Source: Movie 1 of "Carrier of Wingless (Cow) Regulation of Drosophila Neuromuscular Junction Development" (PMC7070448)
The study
The authors remove, knock down or overexpress Cow, which binds the Wnt ligand Wingless outside cells, and test what it does in the structure and transmission of the larval glutamatergic NMJ.

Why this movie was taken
It is the control (vglut-Gal4/+; SynapGCaMP6f/+, no RNAi) for a companion movie of motor neuron-targeted cow RNAi. It shows one muscle 4 type 1b NMJ in a dissected wandering third-instar female larva, with no nerve stimulation. SynapGCaMP6f is a calcium sensor made in the muscle and targeted to the postsynaptic membrane; it reports calcium signals from spontaneous transmitter release. Spinning disk confocal, 63x, 20 Hz (50 ms exposures) for 30 s. Recordings were filtered, registered, bleach corrected and converted to change in fluorescence (ΔF). Single panel; the printed number appears to be the frame count (1 to 600), not seconds. The cyan outline is probably the NMJ boundary, and blue to red probably low to high signal; neither is stated. No scale bar.

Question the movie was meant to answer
Where, when and how strongly do spontaneous release events occur across a control NMJ?

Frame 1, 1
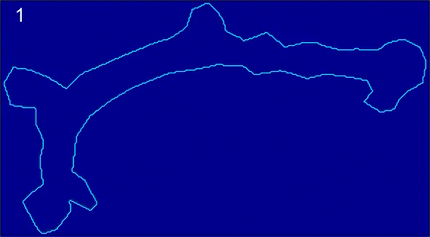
The motor neuron's type 1b terminal runs over muscle 4 as a branched string of boutons, and the outline, probably the NMJ boundary, traces one long arm, a shorter branch and several lobes that are probably individual boutons or clusters. In these terminals generally, each bouton holds many active zones, each facing a patch of glutamate receptors in the muscle's folded membrane, the subsynaptic reticulum. Without a nerve impulse, a vesicle occasionally fuses on its own; its glutamate opens the apposed receptors, which pass some calcium along with sodium. SynapGCaMP6f, held at that membrane, should then brighten locally and fade over a few hundred milliseconds as calcium is cleared and the sensor releases it. A flash therefore reports a release event through the muscle's response, not calcium inside the neuron.

With no stimulation, this control maps where and how often single vesicles fuse when the neuron has normal Cow, the baseline for the knockdown.

At this instant the synapse is between detectable events: postsynaptic signal is flat along every branch, no different from the muscle outside. Because only change in fluorescence is displayed, resting calcium is invisible, and one quiet 50 ms sample says nothing about which sites can release.

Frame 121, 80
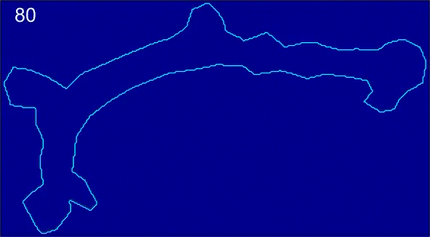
The terminal releases twice within the first second, then falls quiet. SynapGCaMP6f brightens in the side lobe at counts 7 and 8 (about 0.4 s), then at 19 and 20 (about 1 s) where that lobe meets the branch point. Each patch is compact and the rest of the arbor stays flat, so each is most likely one vesicle fusing at one active zone, its glutamate opening the receptors directly opposite. The patches lie about two patch widths apart, so different active zones probably released.

Each signal stays visible for less than 0.2 s. Elsewhere, single-vesicle SynapGCaMP6f signals decay with a time constant of about 0.1 s [PMC12224541], so this is expected if only the upper part of each response shows.

From 22 to 80, nearly 3 s, no site responds at moments no more than 0.1 s apart, so only very brief or weak events could have escaped. One lull does not show that release probability fell, because each active zone releases rarely and by chance. The flat signal does argue against repetitive motor neuron firing, which would drive many active zones at once.

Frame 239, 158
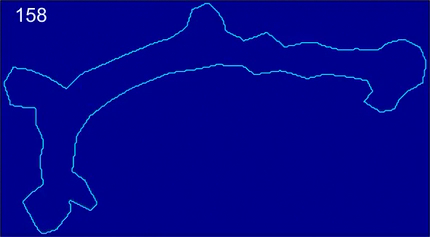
The terminal enters a busy stretch, with ten separate release events between counts 81 and 150, about one every third of a second. They start at the branch point (81) and a little way along the long arm (86), then arise in the side lobe (107), the terminal lobe (114), the base of the mid-arm lobe (123) and the long arm distal to it (130), before the branch point region responds again (133). Successive sites are far apart with flat muscle between them, so neither spreading calcium nor an impulse explains the order; independent vesicle fusions do.

At 135, just beyond the mid-arm lobe, SynapGCaMP6f goes from dark to saturated over a broad patch in one 50 ms sample, then shrinks around a fixed centre and is gone by 142. That fits abrupt calcium entry through receptors and slower clearance by the muscle and sensor. Its strength could reflect a larger quantum, near-simultaneous fusions or better focus.

The distal arm then responds twice at nearly the same spot, at 142 and 147, with no visible signal between. One active zone may have fused two vesicles 0.25 s apart, although blur could merge neighbours. The synapse is quiet from 151 to 158.

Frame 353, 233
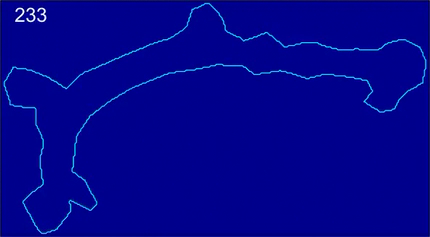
After a quiet second, two sites release almost together: at count 179 SynapGCaMP6f brightens at the base of the mid-arm lobe and in the long arm distal to it, both dark at 177. The muscle between them stays flat and no other site responds, so an impulse, which should reach the whole terminal, is unlikely; two chance fusions are likelier. The distal patch is gone by 180, while the lobe patch lasts until 181, so they also end separately.

At 204 (about 10 s) a site in the long arm proximal to the mid-arm lobe responds for less than 0.15 s. The lobe's base then responds again at 220, close to its earlier site. This signal weakens clearly by 222, recovers to its former strength by 224 around the same centre, and is gone by 228. A single quantal response should only decline after its peak, so a second vesicle probably fused about 0.2 s after the first, at the same active zone or a very near neighbour.

The muscle is quiet again by 233. Blur prevents assigning repeats to one active zone, but spontaneous fusion clearly returns to the same small region.

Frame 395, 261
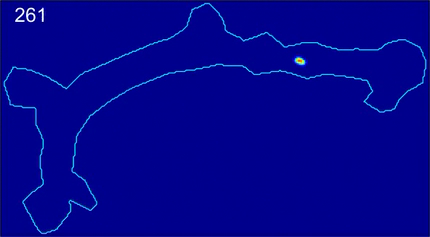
The terminal releases twice in quick succession in the long arm just beyond the branch point. SynapGCaMP6f saturates there at count 237, is still strong at 238 and is invisible from 239 to 241; at 242 a larger patch appears at nearly the same spot, shrinks by 245 and is gone by 246. The quiet gap of about 0.2 s means the second is a new response, not the first one growing, so two vesicles probably fused about 0.25 s apart. They could share one active zone or lie at neighbours that blur cannot separate. Calcium left from the first fusion may still be present below the display cutoff and add to the second signal.

After about 0.7 s with no visible signal, the distal half of the long arm responds at 261 with a smaller, weaker patch that was absent at 259. A small quantum, poor focus or an unseen peak could explain its weakness. The sites light separately, supporting independent spontaneous fusion. Three events within just over a second could still be chance clustering.

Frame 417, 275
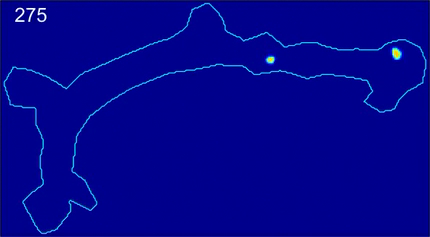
Two more sites release in quick succession, and their calcium signals overlap. SynapGCaMP6f in the distal half of the long arm, proximal to the site active at 261, is dark at 268 and drives the scale to its top over a broad patch by 270. The patch is smaller at 272 and small and weak at 275. That is the course expected of a quantal response: receptors admit calcium quickly, then the muscle clears it and the sensor unbinds it more slowly. A larger quantum, near-simultaneous fusions or better focus could explain the strength.

The terminal lobe, dark at 274, lights by 275. Its later onset argues for independent fusion rather than an impulse. The two patches look alike at 275 but are at different stages, one fading and one newly begun, so a single instant cannot rank their strength.

The weak signal at 261 is gone by 262, so it was visible for less than 0.15 s. It was probably a small response, or one whose brief peak fell between sampled moments.

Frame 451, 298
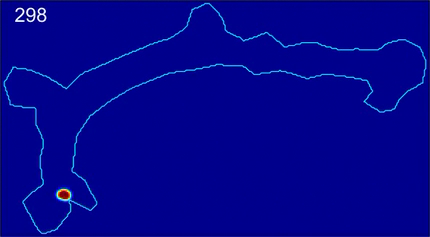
The shorter branch now joins in. At count 298 SynapGCaMP6f saturates in one compact patch where its end lobes meet, the first release seen on this branch. The patch was absent at 296, so this response is caught within 0.1 s of its start. The other branches stay flat, again favouring one vesicle fusing by chance over an impulse, which would invade both branches. Blur prevents assigning the event to a particular end lobe.

Before this, the terminal lobe probably released a second time. Its patch weakens from 275 to 276, then by 278 is stronger than before and centred nearly half a patch width away; it fades at 279 and is gone by 280. One quantal response should not brighten again at a shifted centre, so a neighbouring active zone is the likeliest source, although the small offset leaves a repeat at one site possible.

The distal-arm signal is gone by 276, having been visible for 0.25 to 0.4 s as the muscle cleared its calcium. No site responds from 280 to 296.

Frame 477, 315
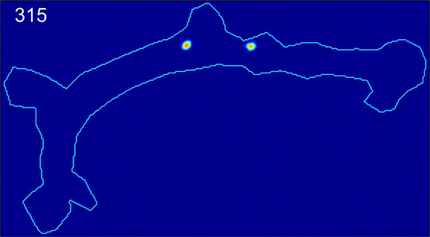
The terminal releases at two sites on either side of the mid-arm lobe, about 0.2 s apart. SynapGCaMP6f at the lobe's proximal base is dark at 309, saturated over a broad patch by 311 and much weaker by 315, when a second patch has lit just distal to the lobe. The muscle between them stays flat, so calcium is not seen spreading from one to the other; two independent fusions are likelier, though so close a pair could also be chance or weak local coupling. The first site lies well over a patch width proximal to the lobe-base site active at 220, so a different active zone probably released.

The first patch shrinks around a fixed centre. Probably calcium is not retreating; as the signal falls, less of its blurred profile clears the display's cutoff, which may also make visible durations too short.

The shorter-branch response weakens by 300 and is gone by 301, so it stayed visible for less than 0.25 s.

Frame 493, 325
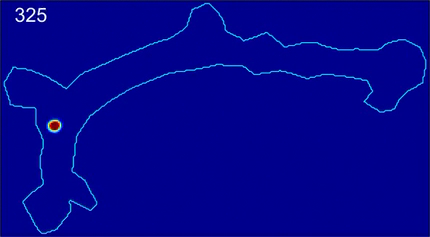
The shorter branch releases again, now at its proximal end near the branch point, well away from the end-lobe event at 298, so at least two regions of this branch can release. SynapGCaMP6f there goes from dark at 324 to the top of the scale by 325, one 50 ms sample later, as expected when receptors opposite a fusing vesicle open at once and calcium enters faster than the muscle removes it. The core is saturated, so its true size is unknown.

Before this, the two mid-arm responses ran out of step: by 316 the proximal patch has gone while the distal one has grown to its strongest, which supports separate fusions. The distal signal is already smaller at 317 and gone by 319. Elsewhere, single-vesicle SynapGCaMP6f signals lose about two thirds of their size in 0.1 s [PMC12224541]. No patch seen so far peaks below about half the displayed scale, so ordinary decay plus a display cutoff can explain the sudden disappearance, and a weaker tail is probably hidden. The whole synapse is quiet from 319 to 324.

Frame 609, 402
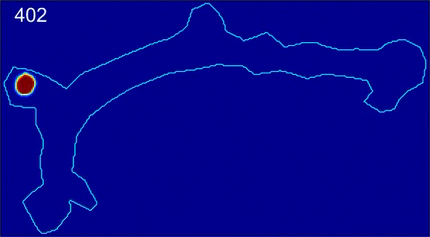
The side lobe produces the strongest response so far. At count 402 (about 20 s), SynapGCaMP6f saturates over a broad patch in this lobe, with its centre at nearly the same spot as the brief event at 107, so one active zone may have released again. The muscle there was flat at 400, so calcium rose within 0.1 s. The patch is wide probably because a stronger signal lifts more of its blurred edge above the display cutoff. A larger quantum, near-simultaneous fusions at neighbouring active zones or better focus could explain it. The flat signal elsewhere argues against an impulse.

The terminal also released three times on the way. The shorter-branch signal is gone by 329. At 341 a small patch appears in the long arm distal to the mid-arm lobe, almost exactly where one arose at 179. At 373 the proximal base of the lobe responds, and at 381 the long arm nearer the branch point, where a modest patch grows to saturation in one sample. The quiet intervals between these events last up to about 1.4 s, so release continued but sparsely, scattered along the arm.

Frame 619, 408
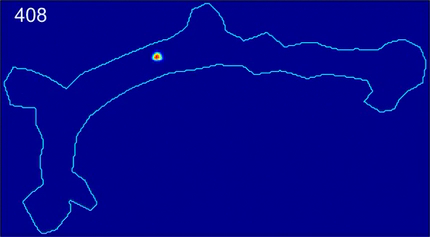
The muscle clears the side-lobe calcium just before the terminal releases in the long arm, between the branch point and the mid-arm lobe. In the side lobe, the SynapGCaMP6f patch shrinks from 402 to 404, is small and weak at 406 and gone by 407, so the response was probably at or past its peak at 402. Its core still saturates at 404; ordinary clearance and sensor unbinding, with the display hiding the weaker tail, can explain the rest of the fall.

The long-arm site goes from dark at 407 to a small but intense patch at 408, one 50 ms sample later, consistent with rapid calcium entry through receptors opposite one fusing vesicle. The response may still be rising, so its small size does not imply a small quantum. Its centre nearly matches that of the event at 204, so one active zone may have released twice, about 10 s apart. The flat muscle between the long arm and the side lobe favours separate fusions over spreading calcium.

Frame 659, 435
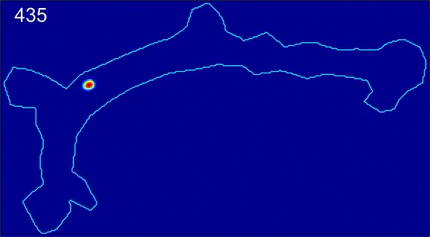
The branch-point region releases at two places about 0.25 s apart. At count 430 a small patch lights on the inner side of the branch point, where the long arm turns into the shorter branch, and is gone by 431. At 435 SynapGCaMP6f brightens where the long arm leaves the branch point, dark at 433, while the rest of the arbor stays flat. The patches are more than one patch width apart, so different active zones probably released. The second lies close to the event at 133, which may have come from the same active zone. Other events in this region, at 81, 237 and 242, were centred farther away, so the region probably holds several releasing active zones rather than one hot spot.

Before this, the response farther along the long arm grows from 408 to a saturated peak near 410, weakens by 412 and is gone by 414, visible for 0.2 to 0.35 s as the muscle clears its calcium. No site responds from 414 to 428, about 0.7 s at moments no more than 0.1 s apart, so few typical events could have been missed.

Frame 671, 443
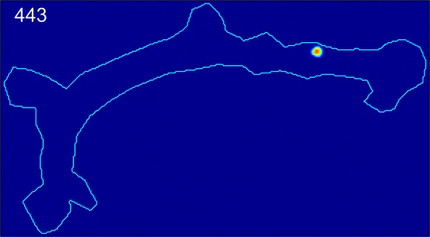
The terminal releases in the distal half of the long arm while the muscle is still clearing calcium at the branch-point site. SynapGCaMP6f at the distal site is dark at 437 and broadly saturated by 439, more than 0.1 s after the branch-point response had appeared. An impulse would cross this small arbor within milliseconds, so the lag favours two chance fusions.

The distal response shows the quantal asymmetry well: it rises within 0.1 s, then shrinks around a fixed centre at each sample and drops out of saturation by 443, 0.2 s later. Receptors probably admit calcium only briefly, while muscle clearance and sensor unbinding set the slower fall. Its strength could reflect a larger quantum, near-simultaneous fusions or better focus. Its centre nearly coincides with those of the events at 142 and 147, so the same active zone may have released three times; the events at 261 and 270 arose more proximally, at other sites.

The branch-point response is largest near 436, weak at 439 and gone by 440, so it was visible for at least 0.2 s and less than 0.35 s.

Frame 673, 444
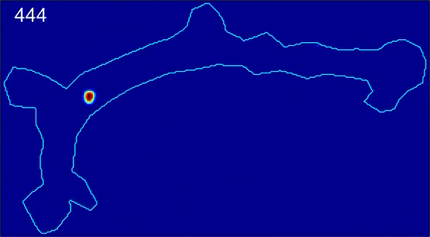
The terminal releases again near the branch point, just as the distal response drops out of view. SynapGCaMP6f there is dark at 443 and saturated at its core by 444, one 50 ms sample later, again consistent with receptors opposite a fusing vesicle opening abruptly. It begins only about 0.5 s after the event at 435, but its centre lies nearly a full patch width away, so a neighbouring active zone probably released rather than the same one. The new patch nearly coincides with the event at 81, which may be a repeat after some 18 s. One close pair could be chance.

The distal signal falls from a strong core at 443 to at most a trace at 444. Ordinary sensor decay would remove roughly 40% in 50 ms [PMC12224541], enough to carry this already fading response below the display cutoff but not back to baseline. Its visible duration, 0.2 to 0.35 s, is therefore probably shorter than the muscle's real response.

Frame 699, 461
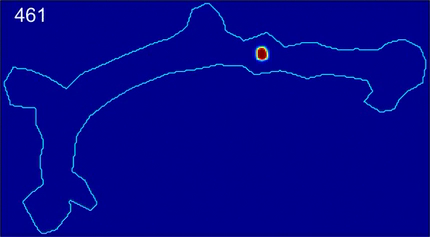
The terminal now releases twice within about 0.65 s in the stretch of long arm just distal to the mid-arm lobe, probably from two different active zones. SynapGCaMP6f there is dark at 447, visible at 448, saturated by 449, small and weak by 452 and gone by 453, the familiar fast calcium entry and slower clearance. The response at 461, dark at 460, is centred most of a patch width farther along the arm, which favours a neighbouring active zone over a second fusion at the same one. The later patch nearly coincides with the event at 130, so it may be a repeat at that active zone.

Between these two, the base of the mid-arm lobe releases as well: a small, weak patch appears at 456 and is gone by 457. Its brief visibility suggests a small response, or one that barely clears the display cutoff. The three patches are separated by flat muscle and by quiet moments, so they are new events rather than one calcium signal spreading; chance could explain the run.

The branch-point response is still saturated at 445 and gone by 447, visible for less than 0.2 s, probably because the display hides its tail.

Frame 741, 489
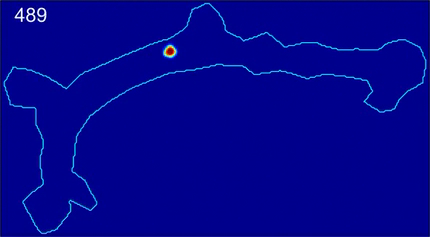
The terminal releases at two well-separated sites in turn, first in the terminal lobe and then in the long arm just proximal to the mid-arm lobe. SynapGCaMP6f in the terminal lobe is dark at 478, saturated in a small patch at 480 and gone by 484. The long-arm patch is dark at 486 and saturated by 488. With the muscle quiet everywhere between the two events, neither spreading calcium nor a shared impulse explains the order; separate chance fusions do. The terminal-lobe site lies about two patch widths from the lobe's earlier events (114, 275), and the long-arm site a little over one from the event at 408, so both probably mark active zones not seen before.

Before this, the response distal to the mid-arm lobe grows slightly from 461 to 463, shrinks around the same centre by 465 and is gone by 466, visible for 0.2 to 0.3 s as the muscle clears its calcium. That steady centre slightly weakens movement as the reason for its offset from the event at 449, so two neighbouring active zones remain likelier.

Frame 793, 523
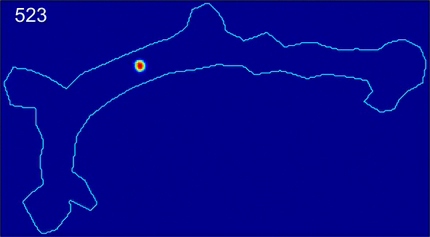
The terminal releases in the long arm between the branch point and the mid-arm lobe, after about 1.6 s with no detected event. SynapGCaMP6f is dark there at 522 and shows a small, intense patch at 523, so the muscle's calcium rose within one 50 ms sample. The patch lies more than two patch widths closer to the branch point than the one at 489, and well over one from the event at 408, so a different active zone probably fused a vesicle. It nearly coincides with the event at 381, which suggests the same active zone released again about 7 s later, although blur could hide a close neighbour. The core stays just below the top of the scale, but the response may still be rising, so this does not rank quantal size.

The muscle had cleared the earlier response by 491, less than 0.3 s after it began. No site responds from 491 to 522 at moments no more than 0.1 s apart, so this lull is real apart from very brief or weak events, and spreading calcium does not link the two releases.

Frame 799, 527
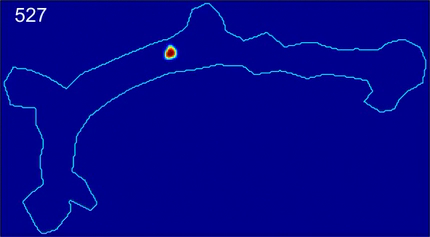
The terminal releases again just proximal to the mid-arm lobe as the muscle's calcium signal nearer the branch point drops out of view. SynapGCaMP6f at the new site is dark at 526 and saturated by 527, one 50 ms sample later, consistent with receptors opposite a fusing vesicle opening abruptly. The earlier patch weakens in place first, and the muscle between the sites stays flat. Spreading calcium should also weaken with distance, yet the second signal is stronger, so a separate fusion is likelier. The new event nearly coincides with the one at 489, so it is probably a repeat at that active zone or an immediate neighbour.

The earlier response is nearly unchanged from 523 to 525, smaller at 526 and gone by 527, so it was visible for at least 0.15 s and less than 0.25 s. It never saturates at a sampled moment, so it was probably a modest signal seen near its peak. A smaller quantum or poorer focus could explain that, though a brief unseen peak remains possible.

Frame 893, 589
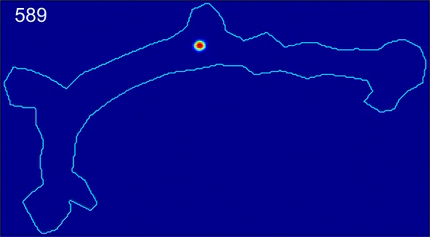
The terminal releases once more where the mid-arm lobe joins the long arm. SynapGCaMP6f there is dark at 588 and shows a small, intense patch by 589, with the rest of the arbor flat, as expected for one vesicle acting on the receptors opposite. The response may still be rising, so its size does not rank the quantum. Events at 220, 312, 373 and 456 also arose around this lobe's base, but their centres differ by half a patch width or more, which suggests several neighbouring active zones.

Before this, the terminal lobe released at 573, in a small patch visible at 573 and 575 and gone by 576, near the lobe's events at 114 and 275. The muscle had cleared the response seen at 527 by 530, and no site responds from 530 to 572, about 2 s at moments no more than 0.1 s apart, so few typical events could have been missed.

With about half a second left, roughly 45 separate events have appeared in some 29 s, about 1.5 per second, still a minimum for this control NMJ because brief or weak events may escape display.

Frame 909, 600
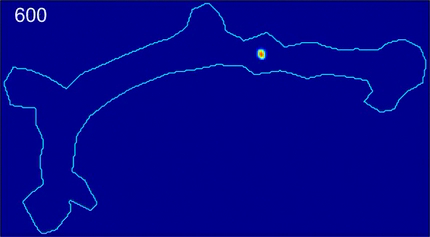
The terminal ends the recording with one more release, in the long arm just distal to the mid-arm lobe. SynapGCaMP6f there is dark at 597, saturated at 598 and already smaller and weaker by 600, so the muscle's calcium rose within 50 ms and is being cleared as the movie stops. Its centre nearly coincides with those of the events at 130 and 461, so one active zone may have released three times in 30 s. Elsewhere, most active zones release spontaneously less than once a minute, but a small group is far more active [PMC9846329]; blur could still merge close neighbours.

The response at the lobe's base weakens in place by 592 and is gone by 593. The muscle is then quiet everywhere until 597, which argues against calcium spreading from that site to the new one.

Over 30 s, this control NMJ released at least about 46 times, always locally and never across the whole arbor. That fits chance fusion at scattered active zones, some probably used repeatedly, but whether Cow alters the pattern requires comparison with knockdown recordings.

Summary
The motor neuron holds glutamate vesicles at many active zones facing receptors in the muscle's folded membrane. When a vesicle fuses without an impulse, these receptors admit calcium locally, SynapGCaMP6f brightens, and the muscle clears the calcium. The side lobe released first, at 0.4 s (count 7), and its base at 1 s (19). After nearly 3 s of quiet, ten events followed between 4 and 7.5 s (81 to 150), touching the branch point, long arm, side lobe and terminal lobe. Release then continued throughout, including probable double fusions at the mid-arm lobe (220, 224) and near the branch point (237, 242), two events on the shorter branch (298, 325), and the broadest response, in the side lobe (402). A 2 s lull (530 to 572) preceded the last three events (573, 589, 598). Best-sampled onsets took 50 ms or less, and single responses stayed visible for less than about half a second, though the display probably hides weak tails. Nothing ever lit the whole arbor.

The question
This movie answers the question partly. *Where*: about 35 of 46 events arose along the long arm and its branch-point end, five in the terminal lobe, four in the side lobe and its base, and only two on the shorter branch. *When*: at least about 46 events in 30 s (1.5 per second), with bursts and lulls no stronger than random timing would produce. This is a minimum, because brief or weak events may escape display. *How strongly* remains largely open: patches vary (402 and 439 broad, 107 and 456 small), but more than half the events saturate, responses below about half scale seem never to be shown, and the scale is uncalibrated. Counted the same way, the companion knockdown recording shows roughly twice as many events, but it also displays weaker signals and is a single NMJ, so Cow's effect is not established here.

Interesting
1. Some spots release repeatedly: events at 130, 461 and 598 share a centre, as do 142, 147 and 439. Across the arbor 18 pairs of events lie within about a quarter of a patch width, where random placement predicts one or two. Some active zones probably release spontaneously more often than others, as reported elsewhere, where 10 to 15% of active zones produced about 40% of events [PMC9846329]. Moderately likely; blur and clustering of active zones in boutons could inflate it. Test: localise events in unfiltered data against Bruchpilot in the same NMJ.

2. The shorter branch covers about a quarter of the outlined area but gave 2 of 46 events, where about 11 would be expected. Its active zones may be fewer or less active, or it may lie out of focus. Moderate confidence that it is quieter, low for the cause. Test: count active zones and refocus on this branch.

3. Three times, release recurred at nearly the same spot within 0.25 s (142 and 147, 220 and 224, 237 and 242). Closely following fusions at single active zones that depend on calcium have been reported [PMC9846329], so one fusion, or the calcium behind it, might favour another. Low to moderate confidence. Test: compare same-site intervals with random timing, with and without a presynaptic calcium buffer.

